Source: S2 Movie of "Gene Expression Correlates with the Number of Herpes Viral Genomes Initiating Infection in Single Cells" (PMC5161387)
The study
The authors built 14 HSV-1 recombinants that differ only by a short DNA barcode, each carrying the red fluorescent protein mCherry. They use them to ask what makes viral gene expression differ between individual cells of the same culture.

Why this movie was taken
It is part of checking how mCherry measured at one time point relates to the rest of the infection. Vero cells (green monkey kidney line) were infected with an equal mixture of the 14 viruses at a multiplicity of infection (MOI) of 10; a companion movie uses MOI 100. mCherry (red) carries a nuclear localisation signal and is expressed from a CMV promoter in the viral genome, so it reports viral gene expression. NucBlue, a nuclear dye (blue), was added 15 min before the first image. Single panel, widefield epifluorescence, one image every 10 min for 18 h (109 frames). The exact time after infection of the first frame is not given. Scale bar 20 µm.

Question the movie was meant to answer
How does the red fluorescence of each cell behave over the course of infection, and how do individual cells compare with one another over time?

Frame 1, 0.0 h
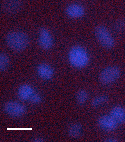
These Vero cells form a monolayer, seen only through their nuclei, which is where HSV-1 works. In HSV-1 infection generally, a virion fuses with the cell, its capsid travels along microtubules to a nuclear pore and injects the DNA genome. Host RNA polymerase II then transcribes it, in competition with host defences that wrap incoming genomes in repressive chromatin. Genomes that escape silencing express immediate-early, early and then, around and after DNA replication, late genes. Here each genome also carries CMV-driven mCherry, whose localisation signal should return the protein to the nucleus. At an MOI of 10 nearly every cell should receive virus, so the experiment asks when each cell switches on, how fast it accumulates mCherry and how far cells diverge.

For now the reporter is silent or below detection: the mCherry channel holds only grainy background, with no nucleus standing out. Genomes may still be in transit, repressed or newly transcribed, since mCherry must also be translated, imported and matured before it fluoresces. NucBlue marks roughly eighteen smooth, rounded or oval nuclei with no obvious fragmentation. They differ in brightness, probably through DNA content, focus and incomplete dye uptake after 15 minutes, so this unevenness says nothing yet about infection.

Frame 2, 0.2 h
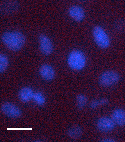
The virus has still produced no detectable mCherry: no nucleus rises above the grainy background. Ten minutes is short for this reporter, because mCherry maturation alone takes some tens of minutes in other work, so genomes could already be transcribed here without any cell showing it. The silence therefore doesn't separate repressed cells from slow ones.

The host nuclei do change. Several hold more NucBlue signal, most clearly the elongated nucleus near the bright central one, and their outlines are crisper. Dye probably continues to enter and bind DNA, but sharper focus would also raise the signal, so this is not evidence of infection. Nuclei also shift by 2–3 µm in differing directions, and two overlapping neighbours now lie side by side. A shared drift contributes, but the differing directions suggest that the cells or their nuclei are moving within the monolayer. The nuclei remain smooth, with no sign of fragmentation.

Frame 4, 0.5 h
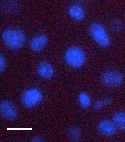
The virus still gives no detectable mCherry: about half an hour into imaging, no nucleus rises above background in the reporter channel, so no cell can yet be ranked as early or late.

The host cells remain motile. The oval nucleus between the large nucleus and the bright central one moves about 6 µm and turns its long axis by roughly a right angle, far more than its neighbours' 2–3 µm, so drift can't explain it. Cytoskeletal forces probably turn the nucleus as its cell moves. The two nuclei that had separated come together again and now make one brighter mass. Widefield light adds through overlapping nuclei, so they are probably stacked, in neighbouring cells or one binucleate cell; this needs no nuclear fusion.

NucBlue continues to rise in several nuclei, as expected for ongoing uptake. One small nucleus brightens much faster than those around it, perhaps by moving into focus or by compacting its chromatin, but its smooth outline shows no fragmentation.

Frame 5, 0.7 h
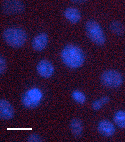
The virus still yields no detectable mCherry about 40 minutes into imaging, with the reporter channel no brighter over nuclei than between them. Genomes could be in transit, repressed, or already transcribed but short of visible protein, so the cells can't yet be compared.

The host cells keep moving. The small bright nucleus travels about 5 µm and tilts its long axis, and the faint nucleus below it moves a similar distance in a different direction, while several others barely shift, so cells probably crawl independently within the monolayer. The stacked pair now resolves as a compact bright nucleus overlapping a larger, dimmer one, which supports overlap rather than fusion.

NucBlue falls in several nuclei, including the elongated one, as their edges soften and the central nucleus looks broader. Focus change explains this better than DNA loss or real swelling. The small nucleus also dims, which weakens my earlier suggestion of chromatin compaction and shows that not all the earlier brightening need be dye uptake.

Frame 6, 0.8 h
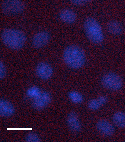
The virus still gives no detectable mCherry after about 50 minutes. The reporter channel is slightly grainier everywhere but no stronger over nuclei than between them, whereas real expression should collect in nuclei, cell by cell. No cell can yet be called an early responder.

The clearest change is in the overlapping pair: the larger, dimmer nucleus now lies on the opposite side of the compact one, a relative shift of about 8 µm in ten minutes. The two have apparently slid past each other at different heights, probably in separate motile cells, although nuclei in one binucleate cell can also rearrange. The compact nucleus dims as they part, as expected when less of its neighbour's light adds to its own. Other nuclei move 4–5 µm in differing directions.

NucBlue falls in most nuclei together, which points to focus or illumination rather than DNA loss. Their smooth outlines show no fragmentation.

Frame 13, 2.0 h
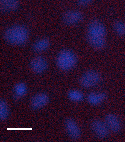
The virus still gives no detectable mCherry after two hours: the reporter channel shows the same grain over nuclei and between them. The silence is now more informative, because mCherry made in the first hour should largely have matured by now. Early output was therefore probably absent or too low to detect, although transcription may already have begun and cells can't yet be ranked.

The host cells remain motile. The compact nucleus and its former partner now lie about 18 µm apart, roughly twice their earlier distance, which favours two separate cells over one binucleate cell. The large nucleus to the right of the central one travels about 17 µm toward the centre in a run of steps, the largest about 6 µm at 1.2–1.3 h, while the compact nucleus below the centre barely moves. Two nuclei in the lower right converge until they overlap. Such cell-specific travel suggests a working host cytoskeleton.

NucBlue is dimmer and softer in most nuclei, probably from defocus, with no fragmentation.

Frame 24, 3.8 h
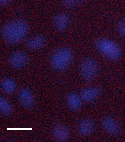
Viral gene expression is beginning to show in a few cells by 3.8 h, though only faintly. The dim nucleus at the lower edge rises above the background scatter from about 3.5 h, and the bright oval nucleus drifts upward from about 3 h, while most nuclei, including others equally rich in NucBlue, stay at background. At least one viral genome in each of these two cells has probably escaped silencing. The rest may still hold repressed genomes, or mCherry below detection.

The host cells still move independently. The bright oval nucleus travels about 15 µm outward and steadily turns by over 45°, while the central nucleus shifts only about 4 µm. A nucleus left of it moves about 17 µm away. The converged lower-right pair separates to about 19 µm, so their contact was transient overlap. Their host cytoskeletons therefore probably still work.

Most nuclei dim, and the upper-left one looks broader. Defocus, spreading or early swelling could explain that, so it isn't yet a sign of viral replication.

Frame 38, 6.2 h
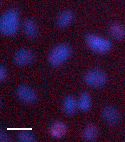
Viral expression is accumulating in several cells at very different rates. The dim nucleus at the lower edge gains about fourfold in mCherry since 3.8 h and is now by far the strongest, so at least one viral genome there is productively transcribed. Its signal fills the nucleus, as expected if the localisation signal works. The bright oval nucleus and a nucleus near the upper right edge also climb, but each carries only a little over a third as much. The early responder's lower-right neighbour follows from about 5 h. Most others stay near background. At MOI 10 these probably received virus too, so the lag may reflect fewer active genomes, stronger repression or host-cell state; the movie can't separate these.

NucBlue rises in most nuclei together at 5.3 h and again at 6.2 h, with a dip between, favouring focus over DNA change. The upper-left nucleus narrows again, weakening the swelling idea. The cells remain motile: its neighbour moves about 13 µm and turns. The early responder's nucleus is still smooth and unfragmented.

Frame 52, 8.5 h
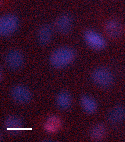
Viral expression is diverging between cells: the early responder adds about 30% more mCherry by 7.5 h and then holds steady, while its neighbours climb from far below. Synthesis there may already only match loss, or fall behind the spread of reporter beyond the nucleus. The upper-right and bright oval nuclei keep rising side by side, each to about 40% of the early cell, and the lower-right neighbour nearly reaches them, so a similar start doesn't ensure fast accumulation. In general, replication adds templates for transcription, but steady output from the incoming genomes could also produce these slow rises, and the movie can't tell them apart. The central nucleus now shows a weak but growing reporter signal, so its cell too has begun viral expression.

NucBlue falls, recovers at 7.7 h and falls again across the cells, pointing to focus or illumination. The cells remain motile: the lower pair moves from about 12 to 20 µm apart, and the early responder's nucleus travels about 6 µm. None visibly fragments, so strong expression hasn't yet brought obvious nuclear collapse.

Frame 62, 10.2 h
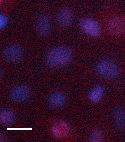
Viral expression is rising in the slower cells while the first responder levels off. The upper-right nucleus gains about half again in mCherry until the reporter outweighs its NucBlue, and the bright oval nucleus gains about 40% and stays close behind. The early responder is still the strongest but no longer brightens and looks softer, so its synthesis may now only match loss, although defocus could hide a rise. The lower-right responder shows little gain. Weaker signals roughly double in the small bright nucleus and in one at the lower left edge, and the central nucleus keeps climbing, so more cells are now expressing viral DNA. The mCherry loss at 9.3 h hits the whole field and reverses, so it is an imaging effect, not viral shutdown.

The upper-left nucleus becomes smaller and much brighter in NucBlue from 9.7 h, while the others dim by 10.2 h. Its cell is probably rounding up or condensing chromatin, through mitosis or death, but the edge cuts it off. Elsewhere, the lower pair separates from 20 to 31 µm, beyond any shared shift, so those cells remain motile.

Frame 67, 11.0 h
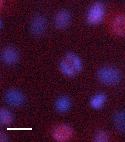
The central cell abruptly reorganises its nucleus while its viral expression is still rising. Its smooth oval narrows to about 18 by 11 µm by 10.7 h, folds into a kidney shape at 10.8 h and by 11.0 h is a rounded ring of patchy DNA around a dim centre. Mitotic entry, with prometaphase chromosomes in a ring, could explain this speed, though the nucleus is wide and only modestly brighter. Envelope folding or early collapse is also possible. HSV-1 replication compartments push chromatin outward in other work (PMC6832731), but as a gradual process. The cell's mCherry is modest, about a third of the early responder's, but has roughly doubled since 8.5 h, so active virus is present as the nucleus reorganises.

The bright oval nucleus travels about 11 µm, turns markedly and brightens in both channels, so focus or compaction probably contributes alongside viral output. The early responder recovers slightly, so its levelling off may have been partly defocus, but the upper-right and oval nuclei now approach it. The nucleus near the left edge begins to show mCherry from about 10.7 h. The condensed upper-left nucleus has almost left the field, so its fate can't be read.

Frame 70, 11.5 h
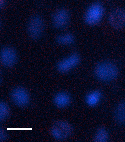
The central cell splits its DNA into two separate masses within about 20 minutes, and loses reporter as it does so. The ring opens into a curved band about 25 µm long by 11.2 h, and by 11.3 h a small upper body and a longer lower bar lie nearly 20 µm apart, still separate at 11.5 h. Mitosis fits the speed and the two bar-like products. However, no metaphase plate was caught, and the masses look unequal and not quite parallel. In other work, cells expressing the viral protein ICP0 before mitosis stall early and later divide prematurely without segregating chromosomes (PMC3447814). Abnormal, virus-affected division is therefore possible here, as is nuclear fragmentation. Between 11.0 and 11.3 h the mCherry over the cell's DNA falls by about half, while other cells hold or gain. Envelope breakdown would release the nuclear reporter and dilute it through the cell.

The drop in mCherry at 11.5 h is different: it hits cells and background together, an imaging effect rather than viral shutdown. The early responder's NucBlue is patchy and stronger along one edge, perhaps chromatin pushed aside by viral replication compartments.

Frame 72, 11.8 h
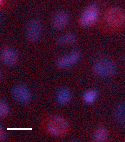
The virus-driven expression was never shut down: mCherry returns across cells and background together, as expected when an imaging lapse ends, but with a new ranking. The bright oval and upper-right nuclei now carry the strongest nuclear mCherry. The early responder, first until 11.3 h, returns with about a quarter less over its nucleus and a broader area of signal, so spreading of the nucleus or of the reporter probably thins it. The left-edge nucleus keeps rising, while the nucleus above the early responder stays close to background.

The early and upper-right responders also show mCherry outside the nucleus, spread to one side, which fits cytoplasm better than symmetric blur. Synthesis may be outrunning nuclear import, or the envelope may be leaking. In the early responder, NucBlue stays stronger toward one edge while mCherry fills the rest, modestly supporting displacement of chromatin by viral replication compartments.

The split central cell's DNA masses stop separating, now about 17 µm apart; the upper one becomes fainter and more diffuse. Chromatin decondensing after mitosis could explain this, but so could defocus, and their inequality still leaves abnormal division possible.

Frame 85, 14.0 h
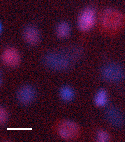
Late cells are overtaking the first responder, so switching on early doesn't fix the final rank. The left-edge nucleus roughly triples its mCherry and passes the early responder at about 13 h. The bright oval nucleus climbs by nearly half and is now the strongest. The two nuclei between them also rise, while the early responder regains only part of what it lost by 11.8 h. Delayed escape of viral genomes from silencing could explain this, as could slow build-up from few active genomes. The compact nucleus left of the brighter small one still shows almost no reporter.

The split central cell's DNA spreads: the lower bar broadens to about twice its width while dimming, and the upper mass grows fainter until their edges almost touch. Gradual chromatin decondensation as daughter nuclei re-form and flatten fits better than fragmentation, so mitosis is now more likely, though the products remain unequal. Their mCherry falls further, to about a third of the pre-division total, and doesn't recover. Loss or dilution at division without new synthesis fits this: in other work 70% of infected cells that divided made no more viral reporter afterwards (PMC5676043).

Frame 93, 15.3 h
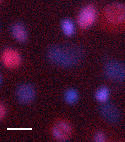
Viral output keeps reordering the cells: the left-edge late responder gains about half again in mCherry and now passes the bright oval nucleus as well, becoming the strongest, while the early responder barely changes. Late onset here doesn't mean low output. The early cell's synthesis may now only match loss, through host shutoff, exhaustion or leakage; its NucBlue remains concentrated toward one side, still consistent with displaced chromatin. A second nucleus at the left edge, lower down and cut by the field border, also climbs and now equals the early responder. mCherry outside the upper-right responder's nucleus also persists, while the compact nucleus left of the small bright one stays nearly silent.

The nucleus beside the bright oval one narrows and brightens strongly in NucBlue from 14.7 h, turning as it does. Its neighbours don't brighten similarly, so cell rounding or chromatin compaction is more likely than a field-wide focus shift. Its smooth outline shows no fragmentation. The nucleus to its left narrows too and travels about 9 µm after 14.8 h, so that cell probably remains motile.

The divided cell's DNA masses now blur into one broad, faint area with little mCherry. Flattened daughters may overlap, or cytokinesis may have failed; without visible cell borders, neither can be excluded.

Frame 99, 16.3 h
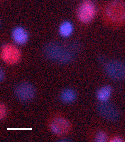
Two moderately reporting cells are reorganising their nuclei late in infection. The nucleus beside the bright oval one keeps compacting into a nearly round body of about 11 by 13 µm. Its left-hand neighbour also rounds and brightens in NucBlue, gradually from about 15.5 h and sharply by 16.3 h. Most other nuclei don't brighten comparably, so focus alone is unlikely. NucBlue rises more than mCherry, favouring chromatin condensation or greater dye entry over a simply thicker, rounded nucleus. Virus-induced rounding and early death could do this, as could mitotic entry, but neither nucleus fragments or shows chromosomes.

The left-edge late responder remains strongest in mCherry, and the bright oval nucleus grows relatively richer in reporter, so strong viral output needn't bring the same condensation. The early responder doesn't climb; mCherry around its nucleus and NucBlue toward one side persist. The compact nucleus stays nearly silent, and the divided cell remains faint and unresolved, so cells still differ widely after 16 h of imaging.

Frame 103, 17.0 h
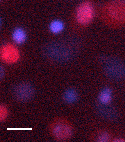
The two condensing cells hold their compact nuclei without progressing to chromosomes or fragments. The one beside the bright oval nucleus becomes almost circular, about 11 µm across, and after 16.5 h moves roughly 8 µm toward the other, far more than its neighbours do. The other narrows to about 10 by 13 µm. The first has now been compact for over two hours, whereas the central cell went from narrowing to split DNA in under an hour. Mitosis is therefore less likely, and virus-induced rounding or early death more likely. A rounded, loosely attached cell could be displaced passively, so this travel doesn't prove active crawling.

The left-edge responder gains only slightly more mCherry while NucBlue fades in many nuclei, probably partly through defocus. Its nuclear centre is near the display's ceiling, so some further rise could be hidden. The lower nucleus at the left edge gains about a quarter and is now third strongest, behind the bright oval one. In the early and upper-right responders, mCherry remains spread around the nucleus, consistent with import overload or leakage. The compact nucleus near the centre stays nearly silent, so the cells remain widely divergent.

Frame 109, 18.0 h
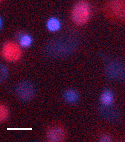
One of the two condensing cells shrinks its nucleus further, probably heading toward death. The nucleus beside the left-edge responder tightens from about 10 by 13 µm to a 9–10 µm sphere, shifting about 6 µm, mostly by 17.3–17.5 h. A dim mCherry patch with a little NucBlue then persists where the nucleus lay. The nucleus has probably moved to one side of a rounded cell while reporter leaks into cytoplasm, although an underlying neighbour could give the same picture. The other condensed nucleus stays round and bright; neither fragments or forms chromosomes, further weakening mitosis.

The left-edge responder is still the strongest. Its centre is clipped at the display's ceiling, but its unclipped rim also rises more slowly than before, so its output is probably levelling off. The bright oval nucleus is flat, while the lower left-edge nucleus gains about 15% more and holds third place. The early responder moves about 6 µm, with mCherry still around its nucleus. The compact central nucleus remains nearly silent through 18 h of imaging. These cells thus differ in onset, rate and final level, and onset alone doesn't predict rank; the movie can't tell whether active genome number or host state sets this.

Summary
HSV-1 genomes must reach the host nucleus and escape repression before host polymerase transcribes them; nuclear-targeted mCherry then reports this CMV-driven expression. In these Vero cells the reporter stayed undetectable for about three hours of imaging while the cells moved independently. By 3.8 h a lower-edge nucleus and the bright oval one had begun to rise, followed by upper-right and lower-right cells. The lower-edge cell climbed fastest and levelled off at about 7.5 h, while the others kept gaining. A left-edge nucleus started only at about 10.5 h, passed the first responder at 13 h and was strongest from 15.3 h. One cell with modest but rising mCherry split its DNA at 11.0–11.5 h, probably in mitosis; its reporter fell to about a third by 14.0 h and never recovered. Two moderately reporting cells condensed their nuclei, from 14.7 h and about 15.5 h, without visible fragmentation, suggesting virus-induced rounding or early death. At least one cell remained nearly silent at 18.0 h.

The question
Partly answered. Each responding cell stays dark, switches on at its own time and accumulates mCherry over hours; some then level off. The abrupt dips affected the whole field and reversed, so they aren't viral. The dividing cell is the clear exception to steady accumulation. Cells differ in onset, rate and final level. At 10.2 h the lower-edge, upper-right and oval nuclei lead and the left-edge one is still dark, yet by 18.0 h the order is left-edge, oval, a second left-edge nucleus and upper-right, with the first responder well down the ranking. The 14.0 h leaders (oval, left-edge, upper-right) mostly stay strong, so a late snapshot predicts the end better than an early one. In the MOI 100 companion most nuclei had detectable mCherry by 3.8 h, against about one in seven here, which suggests that more genomes shorten and even out the delay. With few cells, shifting focus, display clipping in the brightest nucleus and unknown genome number, the movie can't establish a general correlation or its cause.

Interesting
1. The cell that divides was already expressing virus: its mCherry roughly doubled between 8.5 and 11.0 h, then halved as the DNA split and didn't build up again over six hours. In other work 70% of infected cells that divided made no further viral reporter (PMC5676043), and ICP0 makes infected cells divide prematurely without segregating chromosomes (PMC3447814). I am fairly confident of mitosis and of the loss, but not of the cause, since dilution and flattening contribute. Histone and membrane markers, labelled viral genomes and an ICP0-null virus would test this.

2. The two cells with condensed nuclei have only moderate mCherry, while the strongest expressers keep larger nuclei (16.3–18.0 h). Condensation may reflect a host death or defence response rather than viral output. Condensation is likely, death less certain. Live caspase and membrane-integrity reporters, caspase or necroptosis inhibitors, and mock-infected cells given NucBlue would help.

3. The early and upper-right responders show mCherry outside the nucleus, most clearly from 11.8 h, and the early one has NucBlue toward one side. Its nuclear mCherry drops by about a quarter at that time, so spreading of the reporter may explain part of its plateau. Import overload, envelope leakage or defocus could explain the first; replication compartments displacing chromatin could explain the second. Confidence is moderate to low. Confocal imaging with ICP8 and lamin markers, plus a polymerase inhibitor, would separate these.

